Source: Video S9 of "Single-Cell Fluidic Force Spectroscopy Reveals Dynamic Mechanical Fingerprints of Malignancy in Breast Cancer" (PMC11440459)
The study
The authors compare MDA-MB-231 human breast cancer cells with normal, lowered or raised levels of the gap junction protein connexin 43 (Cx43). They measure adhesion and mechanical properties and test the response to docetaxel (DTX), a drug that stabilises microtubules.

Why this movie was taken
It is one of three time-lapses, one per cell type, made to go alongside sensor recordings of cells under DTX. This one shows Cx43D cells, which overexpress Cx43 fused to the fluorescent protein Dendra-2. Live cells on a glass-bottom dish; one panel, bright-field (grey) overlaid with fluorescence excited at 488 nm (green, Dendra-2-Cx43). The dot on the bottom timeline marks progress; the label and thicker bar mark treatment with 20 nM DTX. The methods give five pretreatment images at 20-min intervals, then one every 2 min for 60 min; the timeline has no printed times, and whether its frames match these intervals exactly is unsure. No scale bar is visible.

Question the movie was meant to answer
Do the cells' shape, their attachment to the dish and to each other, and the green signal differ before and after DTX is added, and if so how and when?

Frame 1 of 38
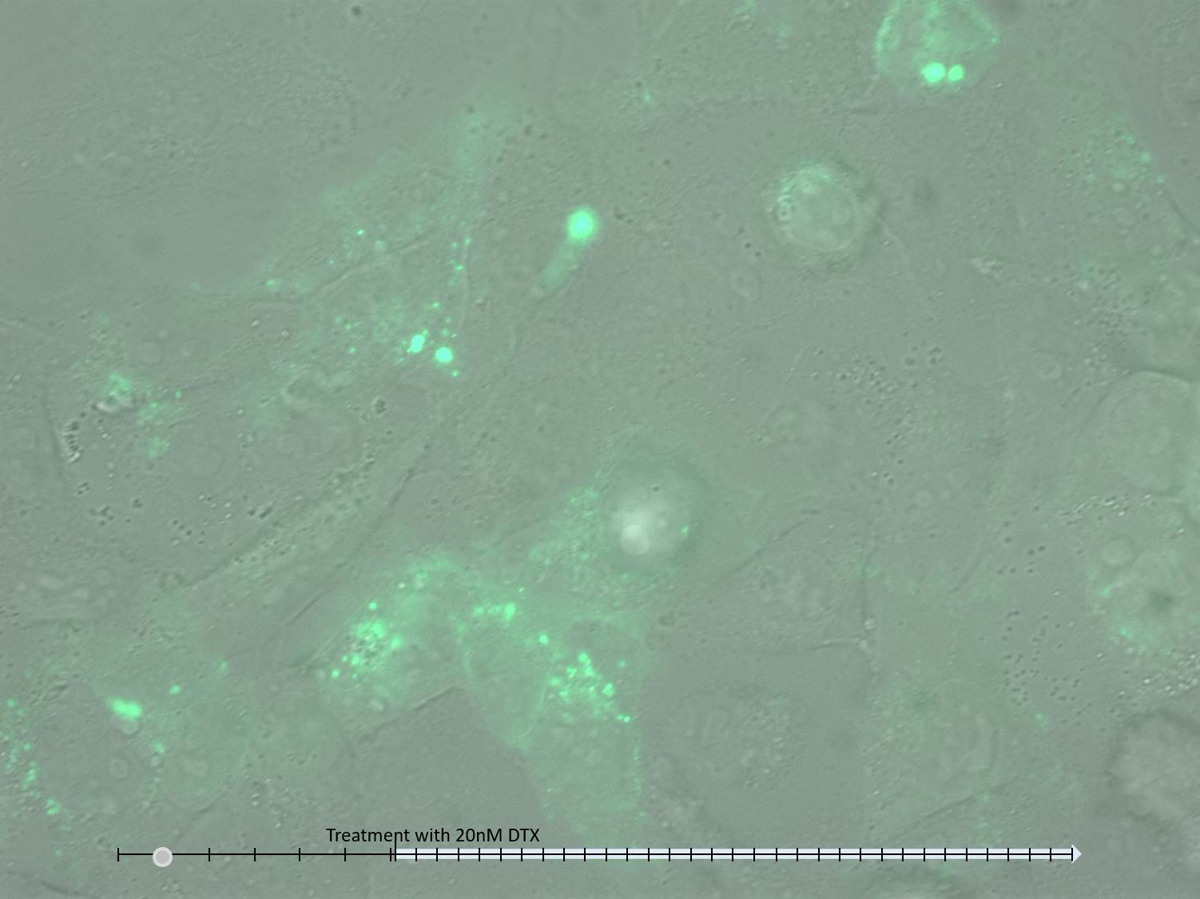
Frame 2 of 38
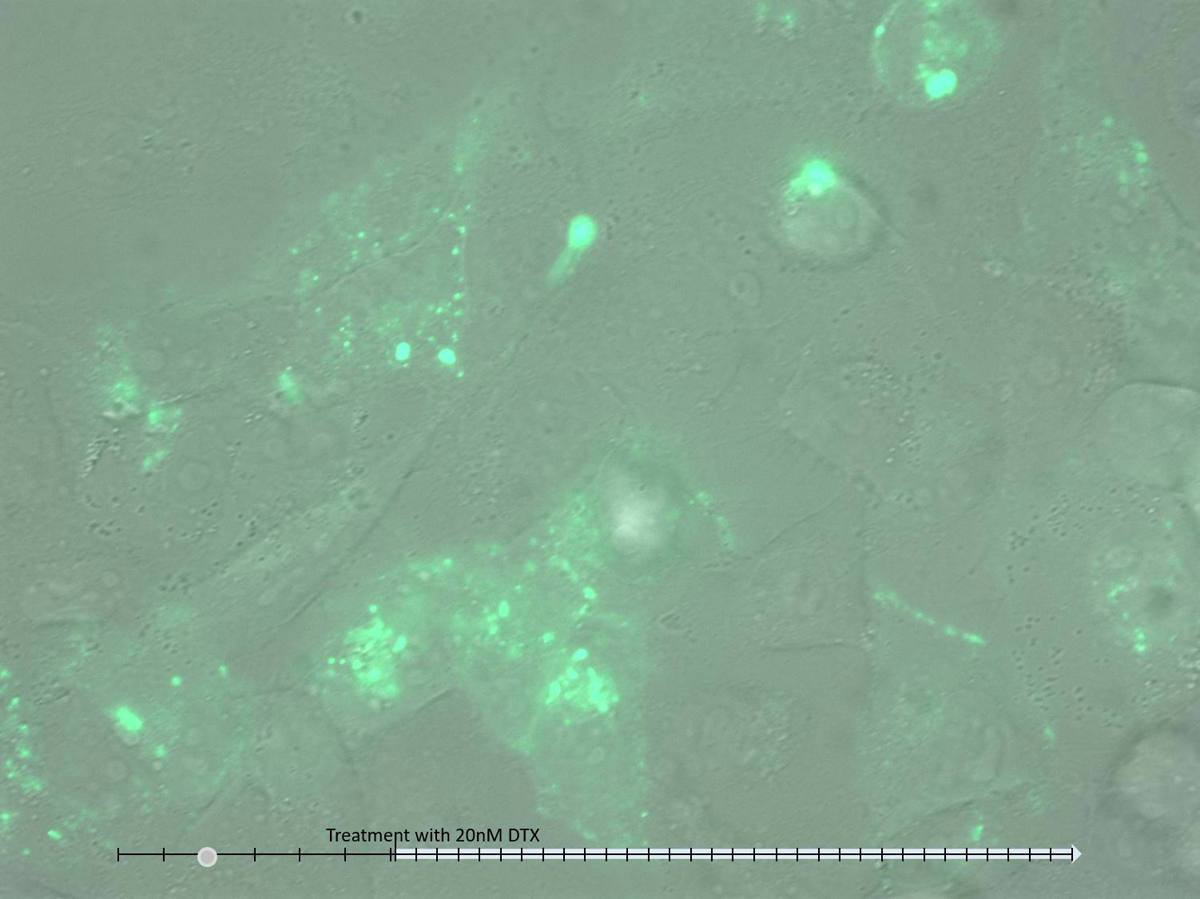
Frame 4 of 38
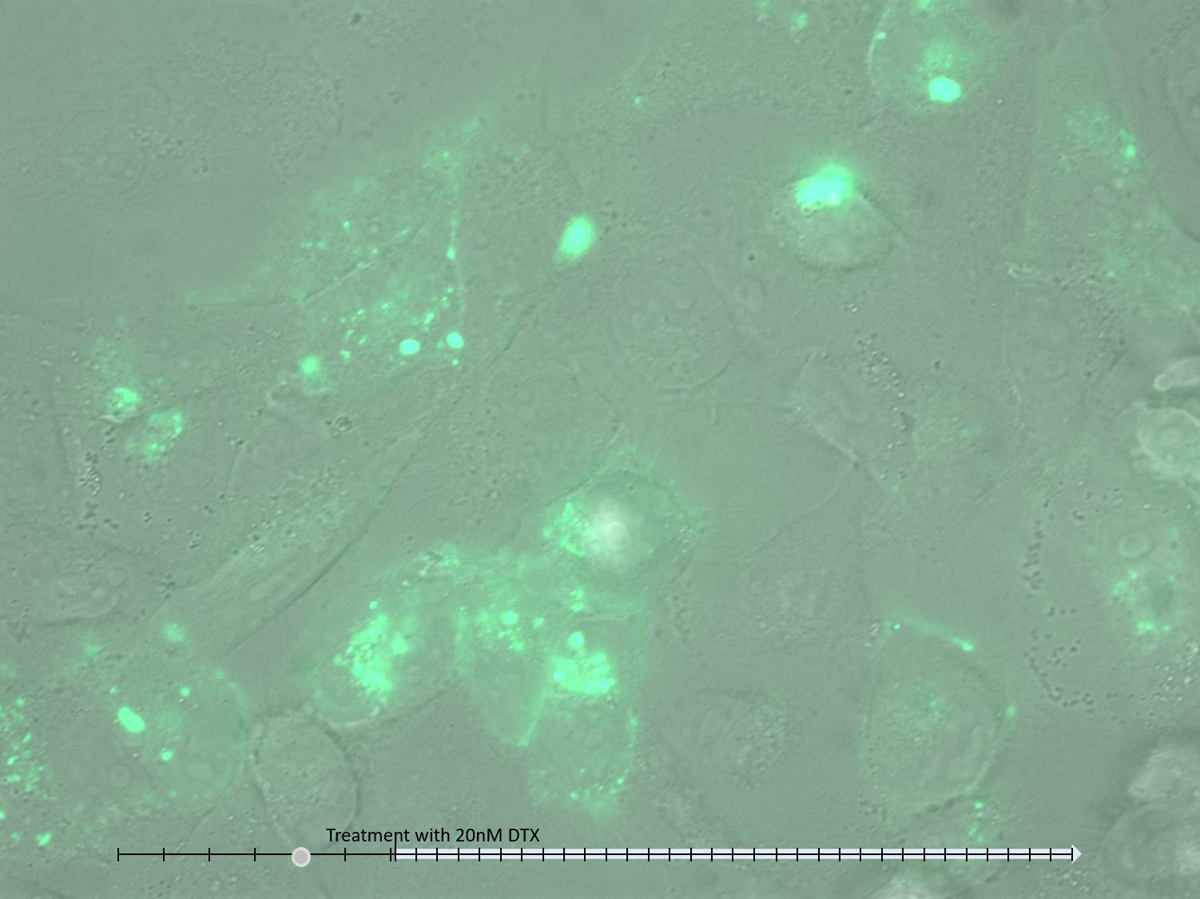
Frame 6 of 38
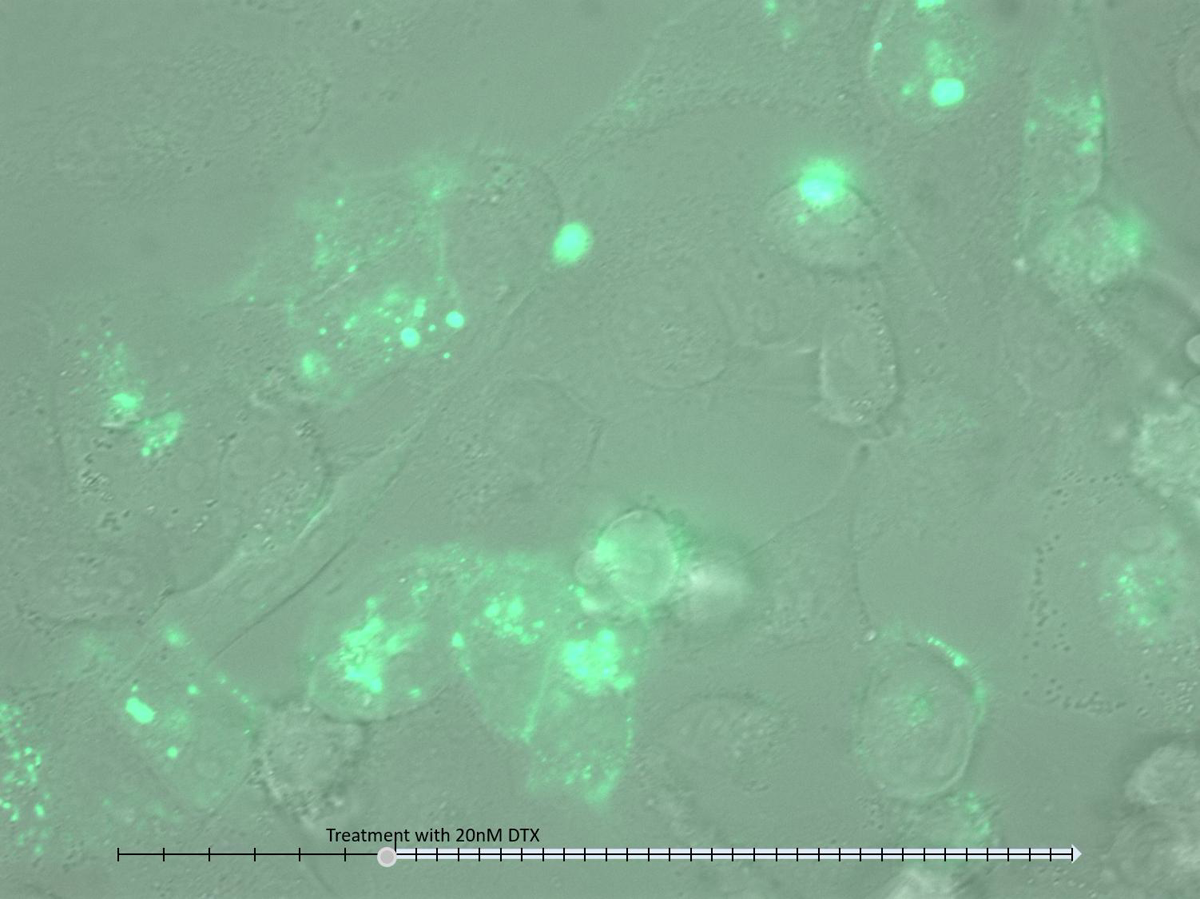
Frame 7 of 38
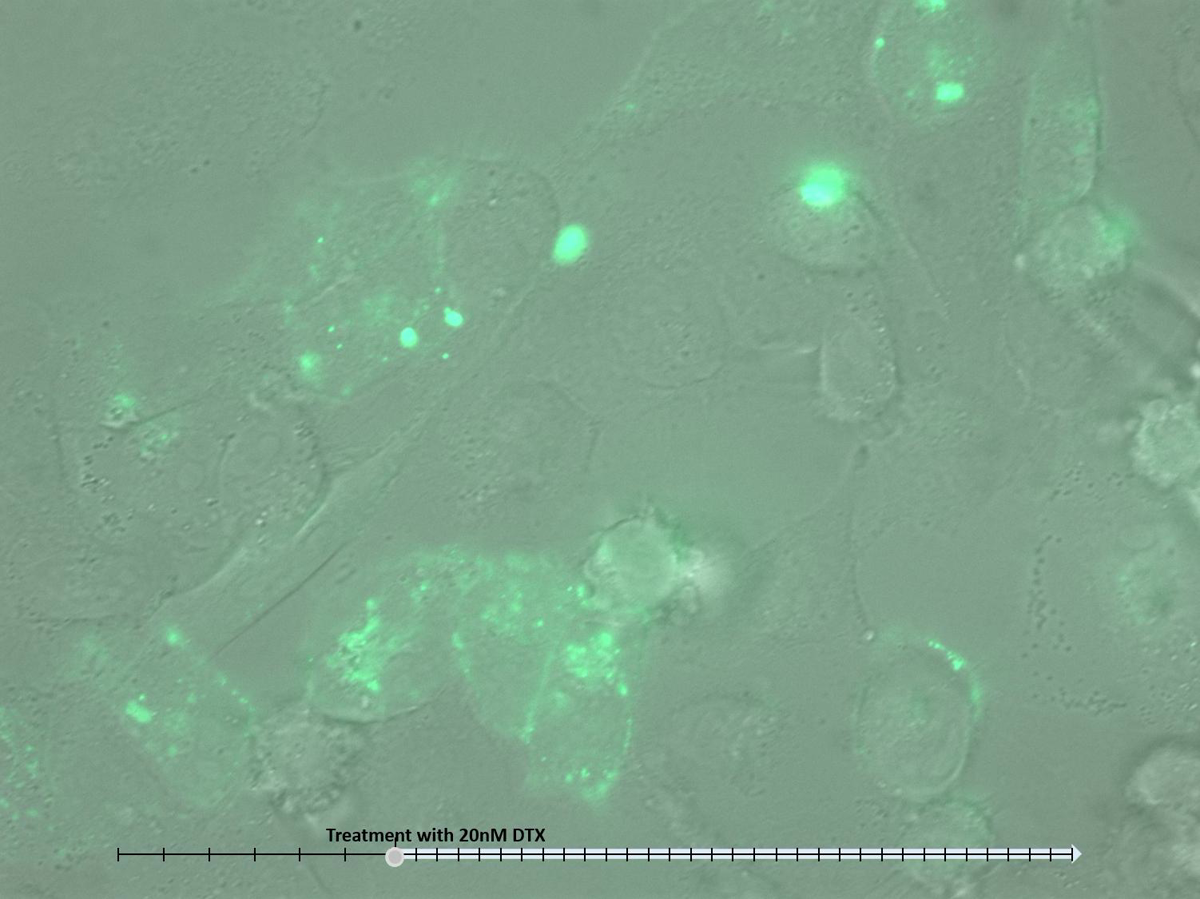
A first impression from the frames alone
A Cx43-packed terminal bulb is hauled along a cell process and changes form. Seen: the body starts tear-shaped with a tail, becomes a round body by about frame 6, shrinks and looks two-lobed around frames 24-28, slides past an unlabelled cell, then moves along a strand toward the elongated cell and ends (frames 33-38) as a spindle shape with fine fibres around it. The elongated cell is only faintly labelled, so the body appears far brighter than the cell it leads to. Inference: Cx43 may be trapped at the end of a retracting process, as a stranded junction remnant pulled from a former partner, or as a large endolysosomal body. Gap junctions are known to be internalised as whole double-membrane pieces, so a torn or captured junction is plausible. A separate anucleate fragment with its own fibres is the main alternative.

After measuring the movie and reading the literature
Bright connexin lump rides a shortening cell arm
In one breast cancer cell, a large and intensely fluorescent lump of the gap-junction protein Cx43 lies at the far end of a long cell arm and comes in towards the cell body as the arm shortens, while many cells around it round up during docetaxel treatment.

Limits first. This is one body in one cell in one movie. Membrane continuity, what the body is made of, and any role of docetaxel cannot be tested here, and no other opened movie carries the Cx43 label.

The body itself is real and was followed through 38 of 38 frames with very little drift. It loses a trailing tail by frame 6, its length falling from 100 to 56 px. It then stays parked until about frame 24 and afterwards travels 111 px almost perfectly straight.

Filtered bright-field explains the path best. To the eye, a thin process joins the spindle cell to the body in the early frames, and from frame 28 the body lies in a spear-shaped tip joined to that cell. The cell shortens in two steps: first the soma moves towards the parked body, then the body comes in to a nearly still soma, the distance falling from 271 to 144 px. So the body is probably carried with the process end, rather than running along a strand. Fine fibres around the tip resemble the retraction fibres left by other rounding cells.

Several measurements do not help this reading. An automatic test did not pick out the strand from the background texture, and green in the soma was not above a nearby background patch. The link therefore rests on the images as seen, and a separate fragment stuck to the cell remains possible. I had suspected that the rounding neighbour freed the tip; timing speaks against it, because the body was already moving at frames 26-27 and the gap opened only afterwards.

The change of form is partly optical. As the body looks smaller its edge sharpens and its halo fades, then both reverse, while one other body stays equally sharp. Saturation prevents measuring how much Cx43 it holds.

Large Cx43 clusters are ordinary in this line, in Fig. 4c and elsewhere in the field, so an ordinary store at the process end is the default. A torn junction is not excluded, but the neighbour is almost unlabelled.

The paper describes rounding and bulging in this movie, not this body. The nearest work opened is a review of whole-plaque internalisation; what remains new is a single unexplained instance. Membrane dye in z-stacks and two-colour partner cells would decide it.

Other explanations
Rivals for the movement:
1) Separate anucleate fragment or migrasome-like vesicle stuck to the cell: about 15%. For: isolated, very bright, fine fibres around it, soma green not above background. Against: no separate refractile body in bright-field in frames 30-38, only a tip joined to the cell (visual); it retracts with the cell rather than being left behind.
2) Active transport inside a stationary process: about 10%. Against: no broad process remains beyond the body afterwards, only fine fibres. Not excluded by marker.
3) Debris or drift: about 5%. Against: small drift, long parking, straight path. No floating-debris control was tracked.
Rivals for the identity (separate question): torn or captured junction about 12%. For: body abuts a neighbour until frames 27-28, and whole plaques can be internalised (PMC4896261). Against: neighbour green only 2-7 units, motion starts before separation, body about 5-6 um by my scale, no partner colour. Surface plaque or other about 28%.
Size change: focus about 65%, true compaction or squeezing about 35%; only one control body and clipped signal.

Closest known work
Nearest: PMC4896261 (opened, passages), a review of annular gap junctions: whole plaques are internalised, including when a cell becomes migratory; generally >0.5 um; they move and split in live imaging. Same: mobile Cx43 bodies. Differs: identity proven there, smaller, no carriage at a process end, no drug. Left as new: only the single instance of a micrometre-scale Cx43-positive body coming in with a shortening process during rounding.
PMC7601615 (opened, passages): Cx43 and tunnelling nanotubes in breast cancer cells, citing Cx43 at nanotube ends. Same: Cx43 at ends of thin processes. Differs: no large body, no retraction event.
PMC10165398 (opened, passages): rounding after loss of adhesion in HeLa, with retraction fibres. Same: mechanics. Differs: no connexin or taxane.
PMC6521103 (opened, passages): same Cx43D line, fusion at membranes and functional junctions; no such body in passages read.
PMC7759836 (opened, passages): live Cx43 turnover, little connexisome formation in up to 40 min.
Abstract only: PMC10399049, PMC11473597.

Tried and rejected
Drift and repeated frames: rejected. Brightness or condensation: not measurable, core saturated. Frames 20-28 shrinkage as material loss: not accepted. Neighbour rounding as the trigger, suggested in my first draft: withdrawn after a check. Automatic strand detection: negative, so it is not used as support. Process shortening in 2 of 2 other drug movies, stated in my first draft: withdrawn, as S7 keeps at least one long process. A link to docetaxel: not testable, since tail loss and some rounding precede it. First tracking script failed, rerun as a check. Literature searches found no direct match; only open papers' titles and abstracts were searched.

